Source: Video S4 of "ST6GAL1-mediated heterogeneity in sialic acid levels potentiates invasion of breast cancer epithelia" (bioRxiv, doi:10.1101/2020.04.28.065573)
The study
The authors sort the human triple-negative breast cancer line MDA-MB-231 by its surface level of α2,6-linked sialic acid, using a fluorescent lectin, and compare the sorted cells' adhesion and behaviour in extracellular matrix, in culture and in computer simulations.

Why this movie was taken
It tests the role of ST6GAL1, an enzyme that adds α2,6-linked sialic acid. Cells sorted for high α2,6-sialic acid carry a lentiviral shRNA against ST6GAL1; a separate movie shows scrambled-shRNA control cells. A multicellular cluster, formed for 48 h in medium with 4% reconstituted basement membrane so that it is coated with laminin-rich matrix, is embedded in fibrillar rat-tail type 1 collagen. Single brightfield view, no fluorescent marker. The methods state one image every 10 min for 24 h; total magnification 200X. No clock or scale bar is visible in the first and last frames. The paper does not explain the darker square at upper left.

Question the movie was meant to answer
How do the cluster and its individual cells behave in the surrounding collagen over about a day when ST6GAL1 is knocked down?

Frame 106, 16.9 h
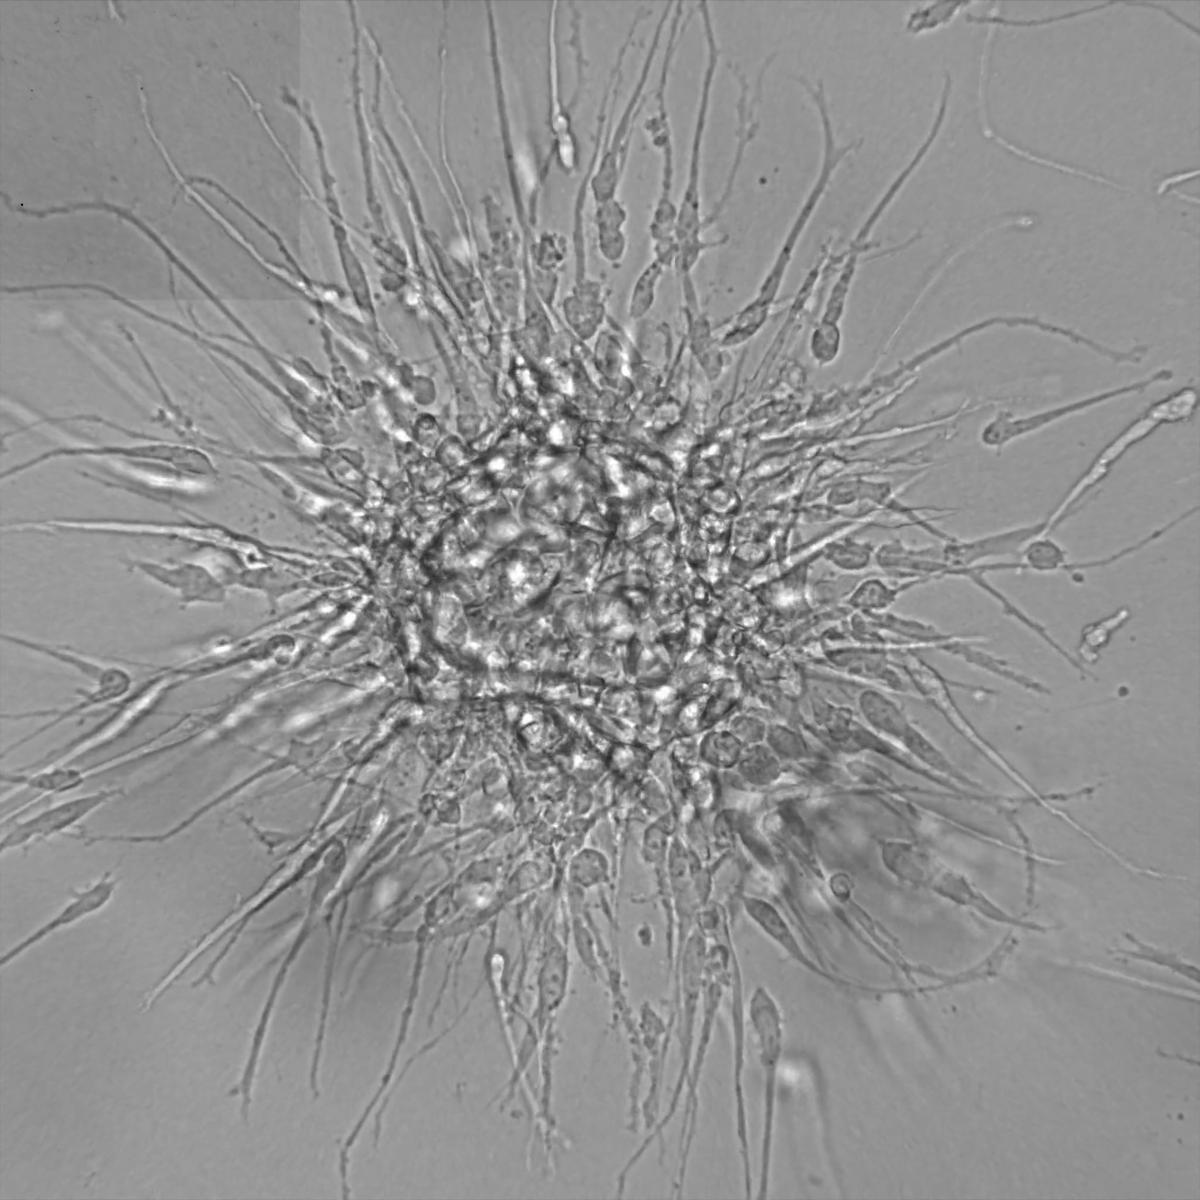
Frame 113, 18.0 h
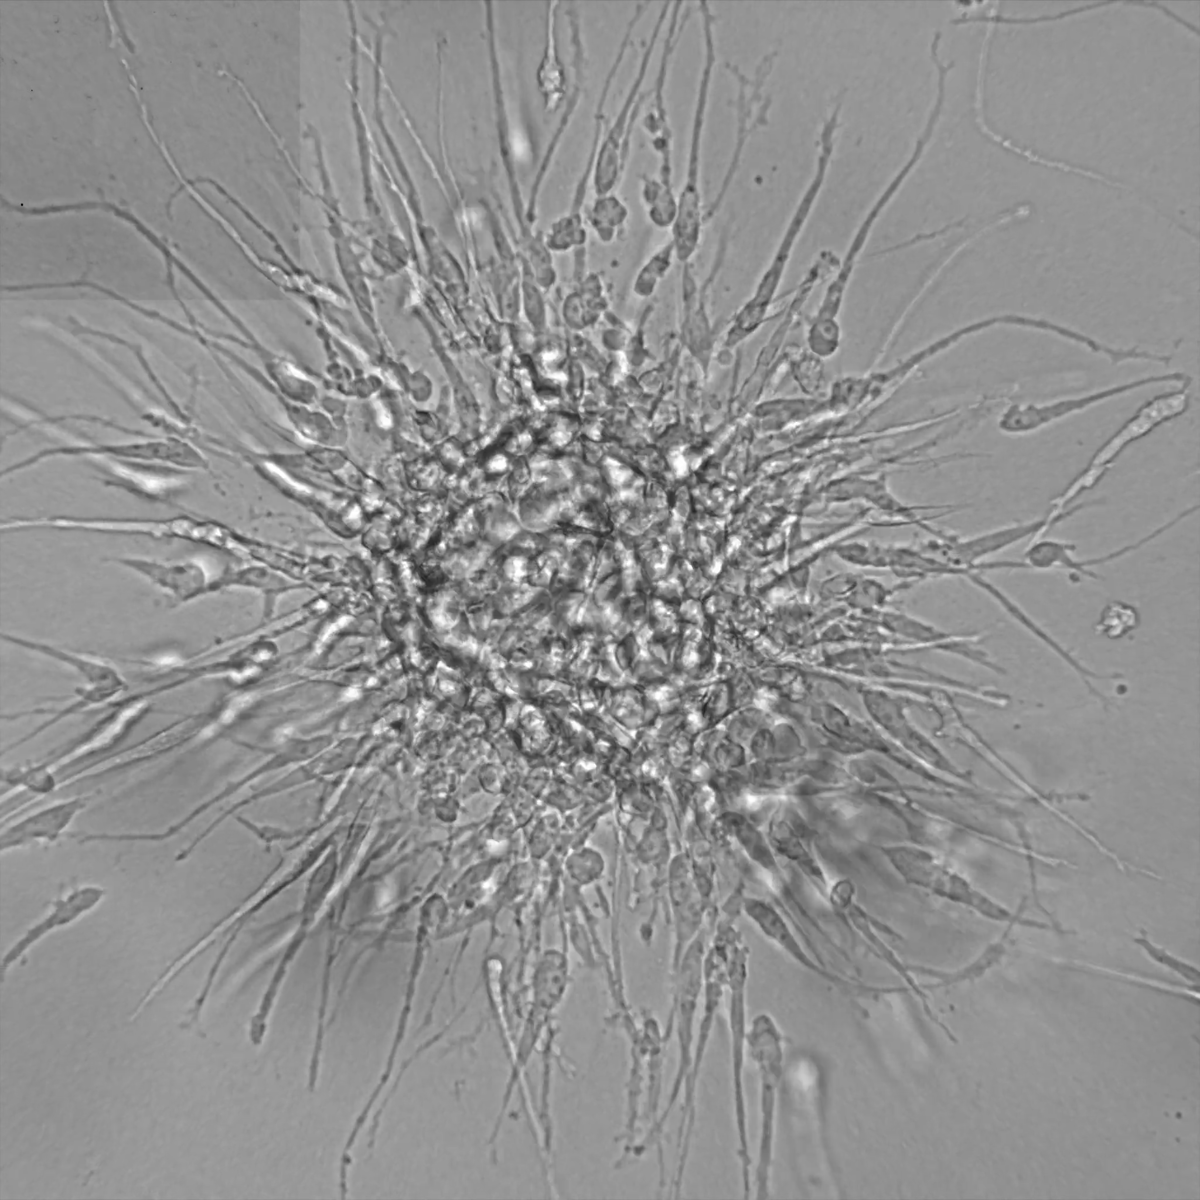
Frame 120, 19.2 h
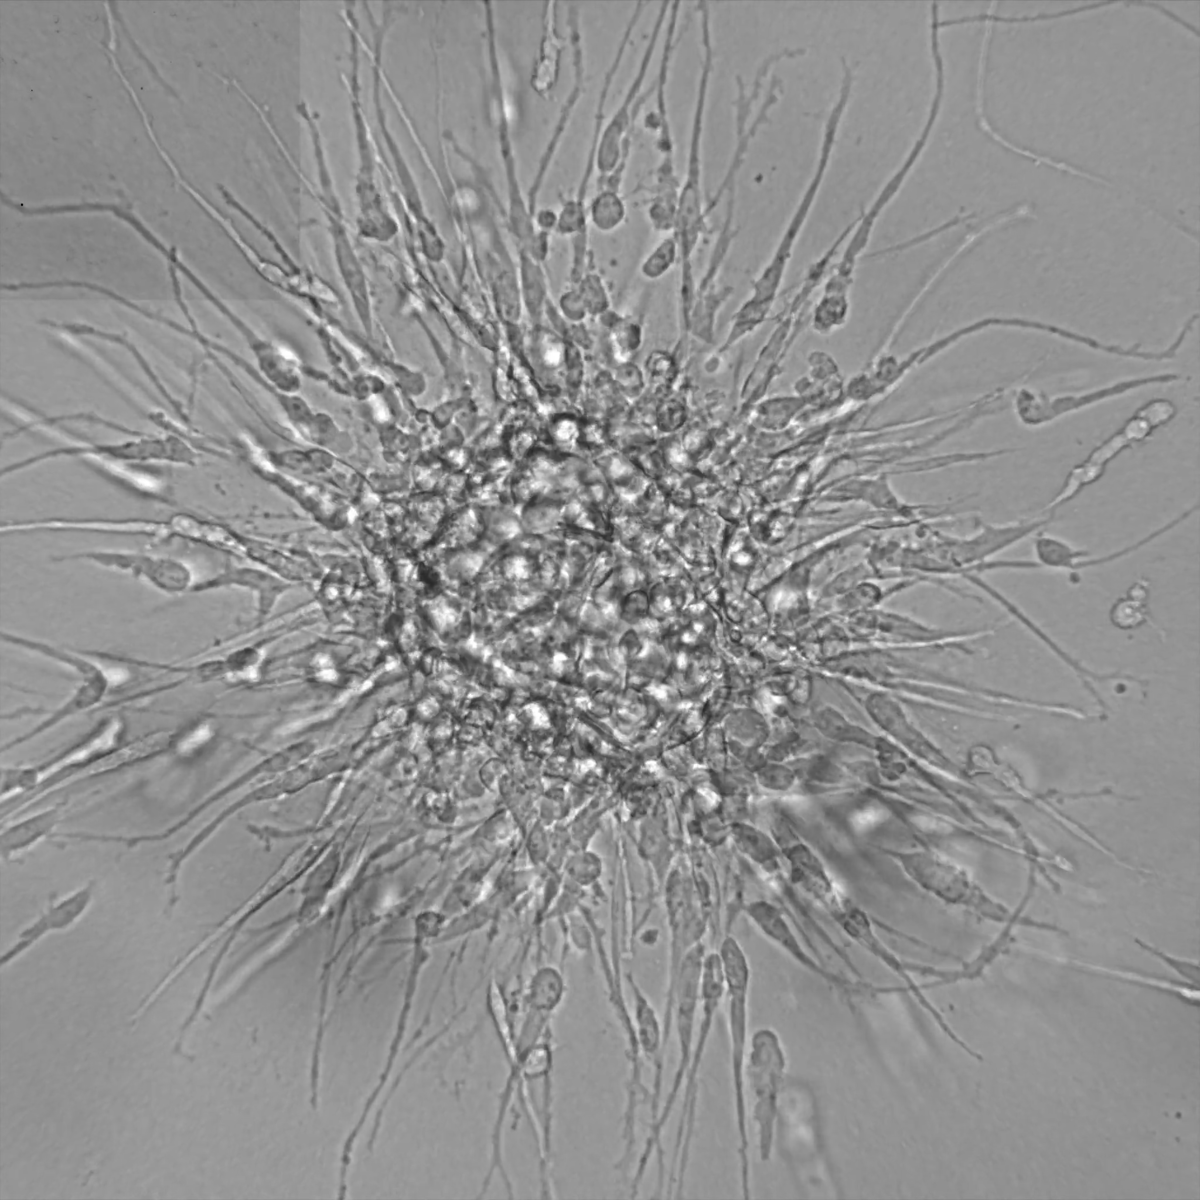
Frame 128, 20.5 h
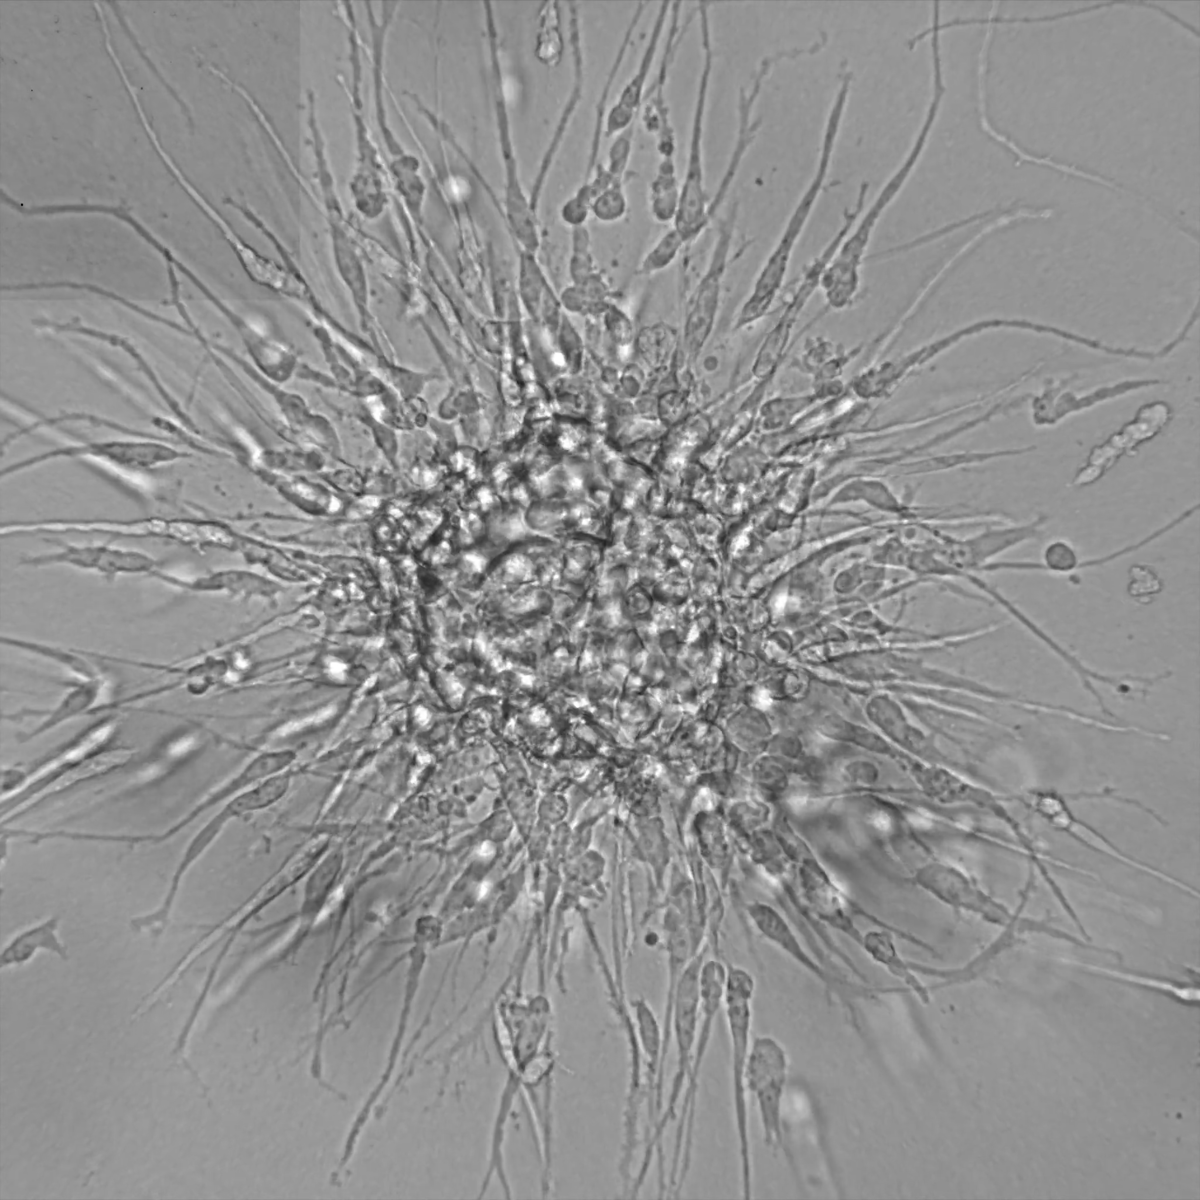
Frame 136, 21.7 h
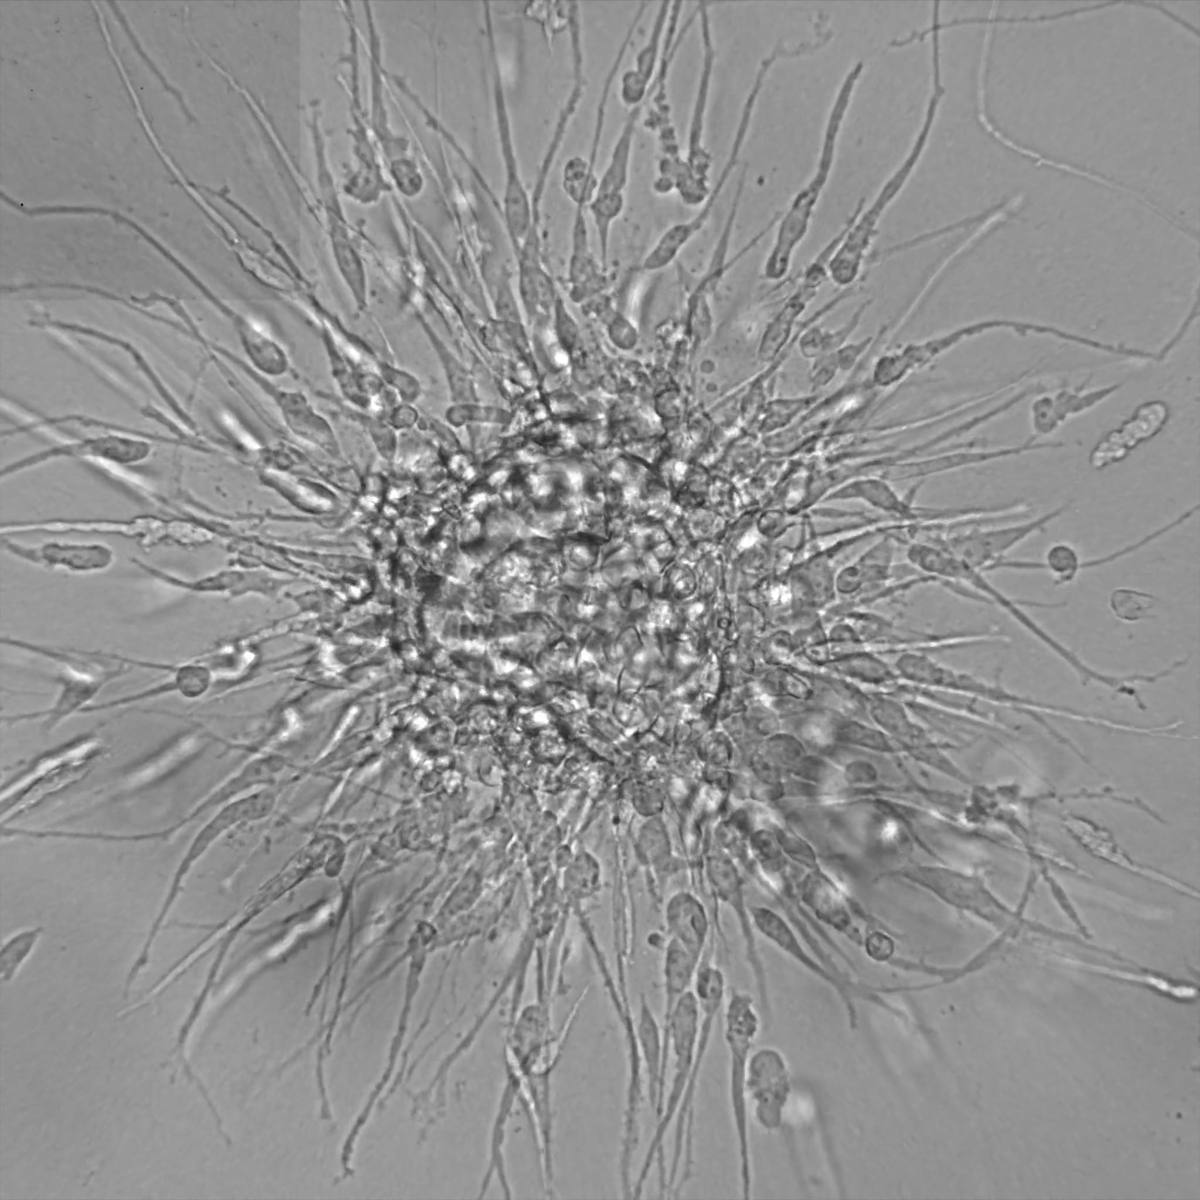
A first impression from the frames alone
An invading cell loses polarity for hours, then respreads and moves outward again. Seen: the cell withdraws its last process by about 17.4 h, stays small, round or lobed and almost in place, respreads with long processes at both ends by 23.2 h, and moves outward after that. Known: rounded, blebbing cells can be dying, dividing or contractile. Inference: respreading without a visible division makes death and simple mitosis less likely. Resuming roughly the earlier direction suggests that the matrix track, or a hidden residual adhesion, stores direction while the cell has no visible front. A single late frame would probably have scored this cell as dead.

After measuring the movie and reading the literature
A rounded cancer cell revives and moves on
One breast cancer cell in collagen pulled in its arms, stayed mostly rounded for about four hours while still creeping and testing directions, then spread and moved on; three cells in a movie without gene knockdown did something similar but for under two hours.

The tests that would settle cause and direction could not be run: there is no nuclear, death, actin or fibre label, and I did not count every rounded cell. What follows concerns one cell in Video S4 and three comparison cells in Video S1.

Seen: a forked cell that had left the cluster on the right flank pulled in its last long process at about 16.4-17.4 h, became compact and lobed, respread with processes at both ends by 23.2 h, and moved outward in the last two intervals. It is one continuous cell in every frame from 100 to 150. Empty corners drift less than 1.5 px.

It was not quiet or in place. It crept 64 px, more than its own diameter, and then 28 px back, and sent out short processes up-right, down-right and right at 18.8-20.0 h, each withdrawn. Process-free bouts lasted about an hour each within a phase of about four hours.

Later movement makes death very unlikely. Division is unlikely: divisions in two companion movies show smooth rounding and two daughters, and this cell shows neither. A failed division is not excluded.

That direction is stored is not established. The last front pointed at +32 to +40 degrees; the new one at -2, with exit at +5. The exit matches the cell's earlier path (+7), but also the plain outward radial direction (+7). In Video S1, two of three respreading cells roughly regained their earlier axis by eye, and one of three went back toward the cluster. These counts decide nothing.

The three Video S1 cells had no knockdown, so a cycle of this kind does not need it. But none lasted as long as four hours (0 of 3), and some rounded cells did not respread before their movie ended, including the Video S1 rosette and a round neighbour here. Three crops of the scrambled control showed no full cycle, which does not establish absence. No effect of ST6GAL1 is claimed.

In the passages and figures examined (Figs 3 and 5, the PDF) the preprint does not report this; it gives counts and mean velocities. The nearest paper opened already describes phenotype switching and directional probing by MDA-MB-231 in collagen. What remains is a timed record of one long cycle, and a caution: a rounded, lobed cell in one late frame of this assay need not be dead. Reversible mesenchymal-amoeboid plasticity is the best description, about 80% likely; its mechanism is inferred.

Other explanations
Probabilities are not exclusive.
Matrix track or hidden adhesion stores direction: about 0.15. For: exit matches the earlier body path (+7 deg); 2 of 3 Video S1 cells respread roughly along their earlier long axis (by eye, angles not measured). Against: exit is about 30-40 deg from the last front, probes spanned more than 110 deg, 1 of 3 Video S1 cells went back toward the cluster, and the radial direction is also +7.
Mitotic rounding: about 0.03. Against: lobed and motile, no furrow or second daughter by f150. Positive controls: divisions in Video S3 (smooth rounding f77-80, two daughters f82-86) and Video S2 (f96-103). Failed division or out-of-plane daughter not excluded; nuclear test not available.
Dying cell replaced by another: about 0.02. Against: frame-by-frame continuity.
Transient stress or light damage: about 0.15. For: several neighbours shorten late, including the incoming cell (f120-138), which re-elongates. Against: many cells stay elongated. No marker.
Focus change hiding processes: about 0.05 for the whole event; the retraction is in focus at f103-110.
Repulsion by a neighbour: about 0.1 for the final exit only. A thin process approaches from the left at f133-148, but the new front starts at f134 before it arrives; contact not resolved.

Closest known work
Nearest: PMC6853323 (opened, passages). MDA-MB-231 in collagen gels show round, pseudopodial, spread and amoeboid phenotypes; cells switch from the pseudopodial state and are thought to probe directions first. Same line and matrix type. Differs: dispersed cells, no sialic-acid manipulation; the passages do not follow one full cycle with its direction. Left as new: only the timed, single-cell record of one cycle of about 4 h.
PMC13345270 (opened, passages): MDA-MB-231 in collagen, 24 h brightfield, 'constant retraction and contraction' of ellipsoidal cells. Differs: shapes averaged per cell.
PMC11327030 (opened, passages): denser collagen gives rounder MDA-MB-231 cells with bleb-like protrusions. Differs: condition averages.
PMC6089916 (opened, passages): modes interconvertible; amoeboid HT1080 cells switch between blebby and pseudopodial states. Differs: induced RhoA, other line.
PMC4630101: could not be opened. PMC4328143: listing only.

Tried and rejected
Cell replacement: rejected by viewing every frame. Stage drift: under 1.5 px in two empty corners; a third box containing moving cells gave 5.6 px and was not used as a drift measure. First segmentation missed f100-106 and was unreliable on f138-148; the second failed at f139-146. Automatic speck tracking followed the cell and was discarded. Near-identical consecutive frames: none found. Neighbour contact as start of respreading: timing does not support it. Not done: a count of all rounded cells with old and new directions in knockdown and control (the first reader's own proposed test), because overlapping processes defeated segmentation and the call limit was reached. No rate, knockdown effect or direction statistic is claimed.

